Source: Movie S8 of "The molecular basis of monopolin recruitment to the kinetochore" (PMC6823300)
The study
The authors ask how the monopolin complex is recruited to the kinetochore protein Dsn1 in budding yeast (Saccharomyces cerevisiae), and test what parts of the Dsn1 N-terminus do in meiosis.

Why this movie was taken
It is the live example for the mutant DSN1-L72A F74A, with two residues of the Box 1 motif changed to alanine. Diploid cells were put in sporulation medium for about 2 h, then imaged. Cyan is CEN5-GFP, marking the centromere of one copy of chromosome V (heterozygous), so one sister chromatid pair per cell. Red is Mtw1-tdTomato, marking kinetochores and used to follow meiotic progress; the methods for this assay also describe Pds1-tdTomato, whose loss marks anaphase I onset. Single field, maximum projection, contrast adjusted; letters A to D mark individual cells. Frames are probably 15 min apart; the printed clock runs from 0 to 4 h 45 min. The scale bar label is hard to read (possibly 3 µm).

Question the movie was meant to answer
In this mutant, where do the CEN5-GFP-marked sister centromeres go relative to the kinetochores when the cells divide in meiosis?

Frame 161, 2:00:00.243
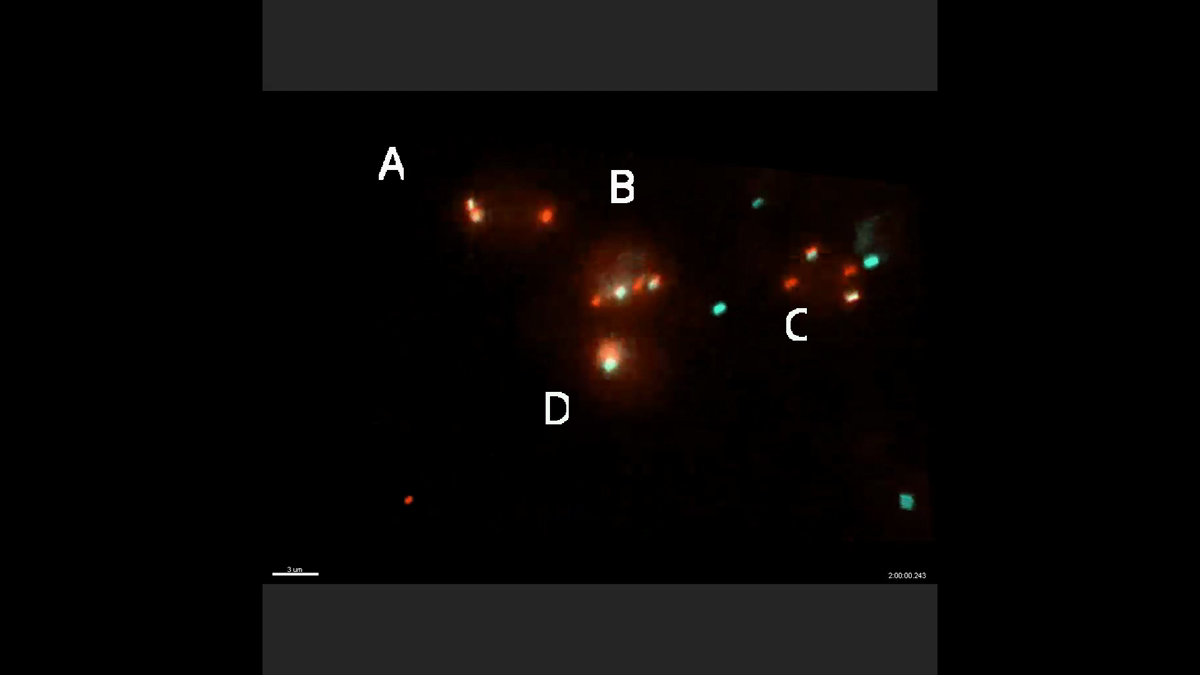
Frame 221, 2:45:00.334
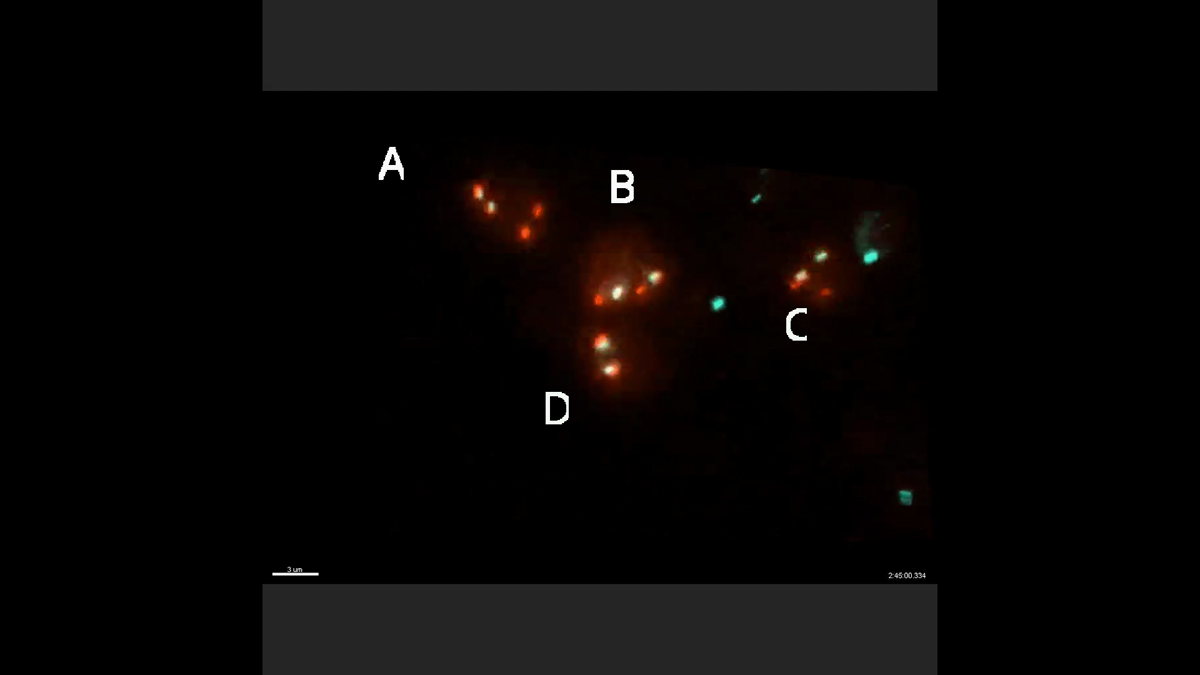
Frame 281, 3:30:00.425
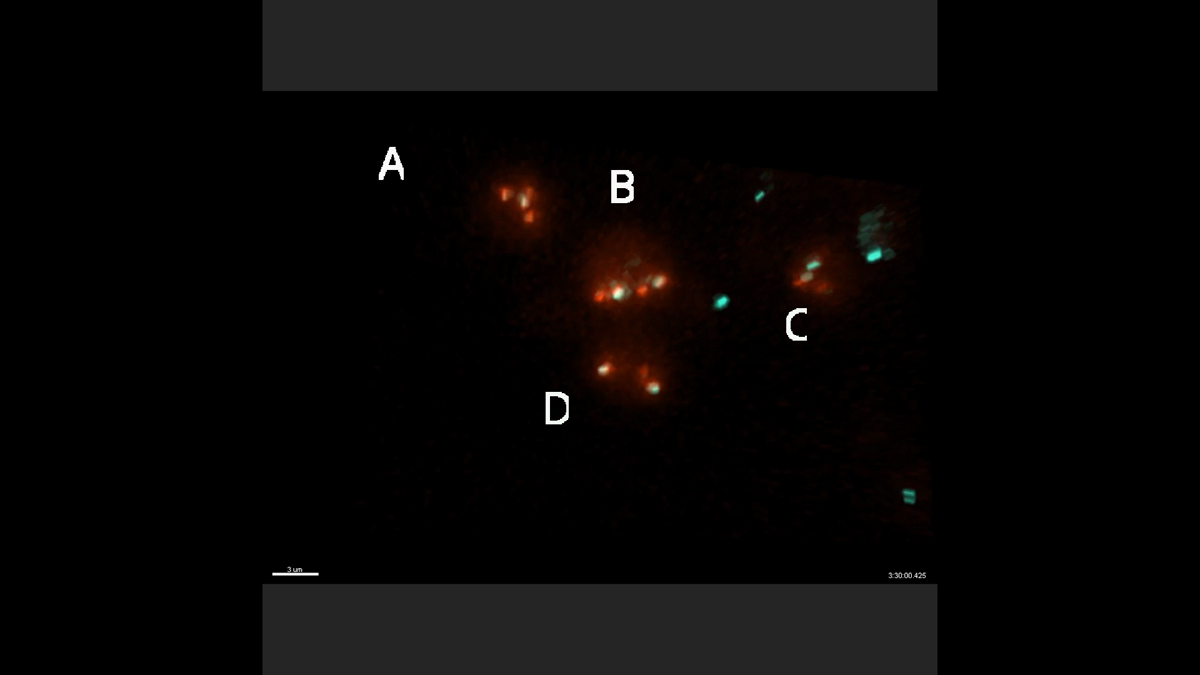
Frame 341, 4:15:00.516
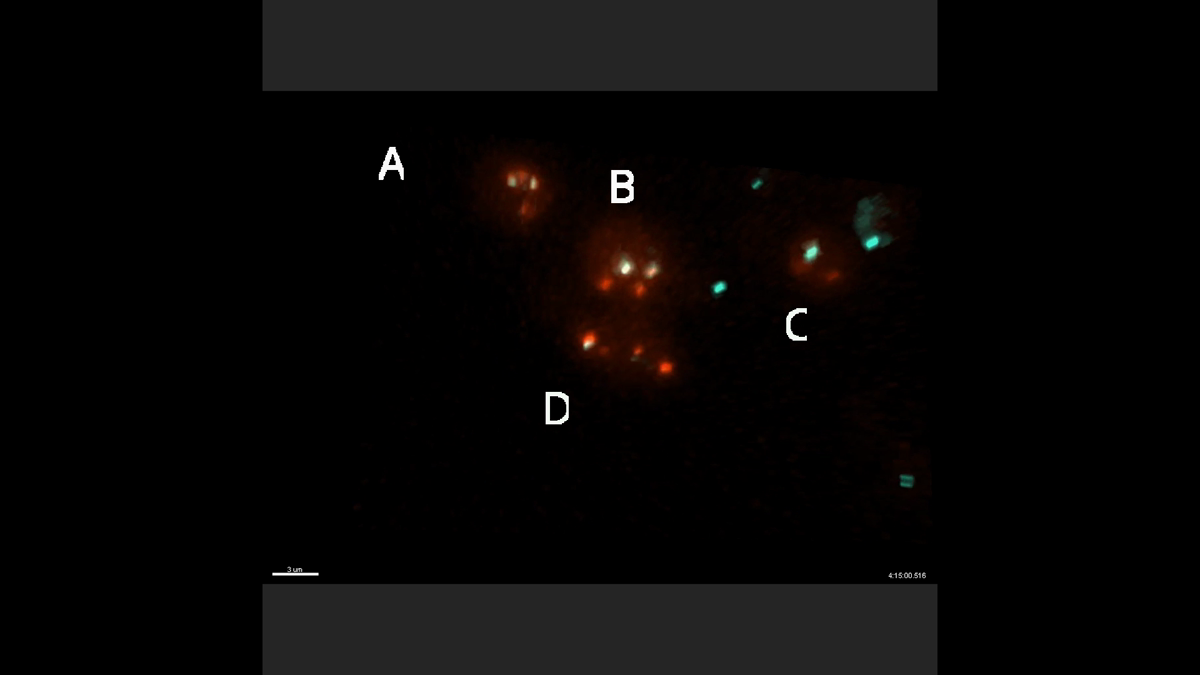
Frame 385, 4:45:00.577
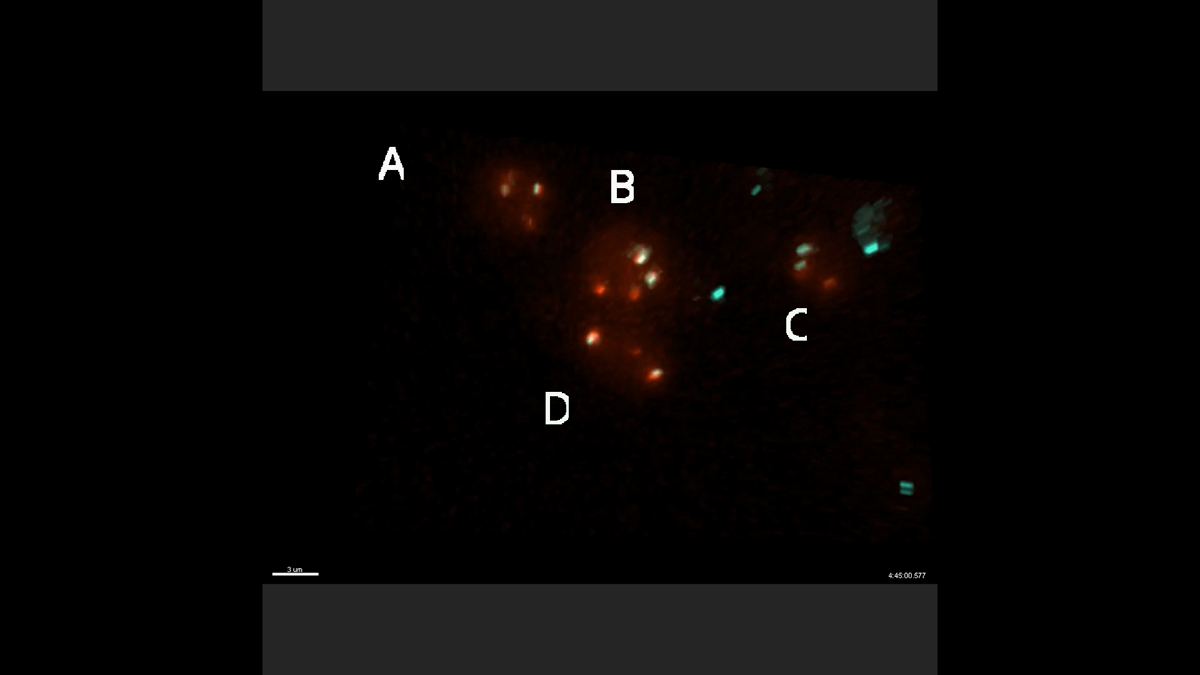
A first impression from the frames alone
One CEN5 sister leaves its pole, crosses the cell as a smear, then returns to the pole it left. Seen: at 3:30 each Mtw1 mass in D has a CEN5 focus. At 3:45 one focus stays with its mass, while the other mass has no compact CEN5 and a faint CEN5 smear lies between the masses. At 4:00 the smear is beside the sister's mass. At 4:15 a faint CEN5 signal lies by an inner Mtw1 cluster near the original end, and at 4:30 to 4:45 a compact focus sits on the outer cluster there. The Mtw1 masses stay apart throughout, so this chromatid moves independently of the bulk kinetochores. Inference: residual pericentromeric cohesin may pull a bioriented sister back until it is cut at meiosis II. Alternatively, a lone sister without a partner could repeatedly change attachment on a meiosis II spindle. The smear favours stretched chromatin, and the eventual return to its own side favours a chromatid that never lost its own-side connection. Projection and 15 min sampling limit confidence.

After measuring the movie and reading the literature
A sister centromere stretches, vanishes, then reappears
In 2 of 15 labelled dividing yeast cells, a centromere that had split from its sister faded into a faint streak between the two ends of the cell for about 45 minutes and then became a compact spot again, which fits sisters that are pulled apart while still joined, although the cause was not tested.

What is missing comes first: the movie has no cohesin, spindle-pole or microtubule marker, no z-stacks and 15 min gaps, so the cause cannot be tested here.

What is seen: cell D carries one fluorescent chromosome V sister pair in a Dsn1 mutant that recruits monopolin poorly. At 3:30 the two CEN5 dots sit on separate kinetochore masses. In the next three images the right mass keeps its kinetochore signal but loses its centromere dot, to 2-5% of the former GFP; 57% is back at 4:30. At 3:45 a streak about 1.7 µm long lies between the masses and holds as much GFP as the remaining dot. A non-dividing dot in the field is unchanged. The streak passes the middle but is not shown to reach the other pole.

Count: an isolated streak occurs in 2 of 15 labelled cells from six movies, D and S1 cell B. In S1 B it is followed by near-disappearance and then a compact spot. The test detects one frame of each excursion, so the count is a lower bound. The two labelled cells of the near-wild-type movie lack it, but two cells cannot establish mutant specificity, and no wild-type movie exists.

Against my reading: another cell, S3 A, loses all its GFP at two single time points and regains it with no streak, while kinetochores remain visible. Detection loss therefore happens in this imaging. D differs because one sister only is lost, for three time points, with a streak at the first two. At 4:15 most of that sister's GFP is missing, and faint GFP lies by an inner Mtw1 spot, so a lagging kinetochore is possible. By 4:30 the dots are about 5 µm apart, so any tether had ended or stretched greatly. A sister exchange near 4:00 is not excluded.

The event belongs to a longer sequence of split, rejoin and split, which the authors already describe as frequent splitting and re-association and attribute to surviving cohesion. Related work supports that logic. I put a stretched, cohesin-tethered sister at about 50%. New is only the one-sided stretched interval with probable same-end return, in one cell. The caption scores D as co-segregating, although both masses carry GFP before and after; the frame used for scoring is unknown, and one cell says nothing about the plotted fraction.

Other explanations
(1) A lone or wrongly attached sister detaches, lags and is recaptured. For: right focus lost while the main mass stays; beads beside the inner Mtw1 spot at 4:15. Against: earlier rejoining with the sister; stretched form. 25%.
(2) Detection loss: out of the imaged z-range, motion during the stack, or contrast clipping, with the streak partly nucleoplasmic TetR-GFP in the bridge (visible in Fig. 3c). For: S3 A loses all GFP for single time points while Mtw1 remains; GFP not conserved at 4:15. Against: in D loss lasts three time points, only one sister is lost, its Mtw1 stays visible, and a static dot is normal. 15%.
(3) The sisters exchange ends unseen near 4:00. For: 15 min gaps, near-merger. Against: an inner Mtw1 satellite stays nearer the right mass from 3:30 to 4:45, which argues against a whole-spindle flip but not against sister exchange. 10%.

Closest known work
Nearest: PMC6823300 (source, opened): splitting and re-association of CEN5-GFP in Dsn1 mutants with the cohesin explanation. Left as new: a one-sided, stretched GFP interval of three time points after separation, in one cell with likely same-end return.
PMC6426077 (opened, passages): mam1/spo13 CEN5 live assay, cohesin limits separation, centromere breathing; no one-sided interval in the passages read.
PMC6547162 (opened, passages): same assay and distance classes.
PMC4066400 (opened, passages): biorientation in meiosis I partly removes Sgo1/Rec8; population scores.
PMC3701701 (opened, passages): dsn1-delta110 gives stretched DNA and split URA3-GFP; other locus.
PMC12405888 (opened, passages): sister separation without Clb4; return not described in the passages read.
PMC8061696 (title and abstract only): centromere oscillation in fission yeast meiosis I.

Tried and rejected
Repeated or spliced frames rejected. Bleaching and whole-field defocus rejected by the static dot; local z-loss is not rejected. Red bleed into blue about 0.04, subtracted. Whole-spindle flip unlikely from the Mtw1 satellite. First diffuse-object count (8 of 72 in S1 v 1 of 68 in S2) withdrawn as evidence: many hits were compact dim dots. Mis-cropped S8 A and C were redone. Whether the streak carries its own Mtw1 could not be unmixed. Searches for stretched arrays and one-sided return found nothing closer.

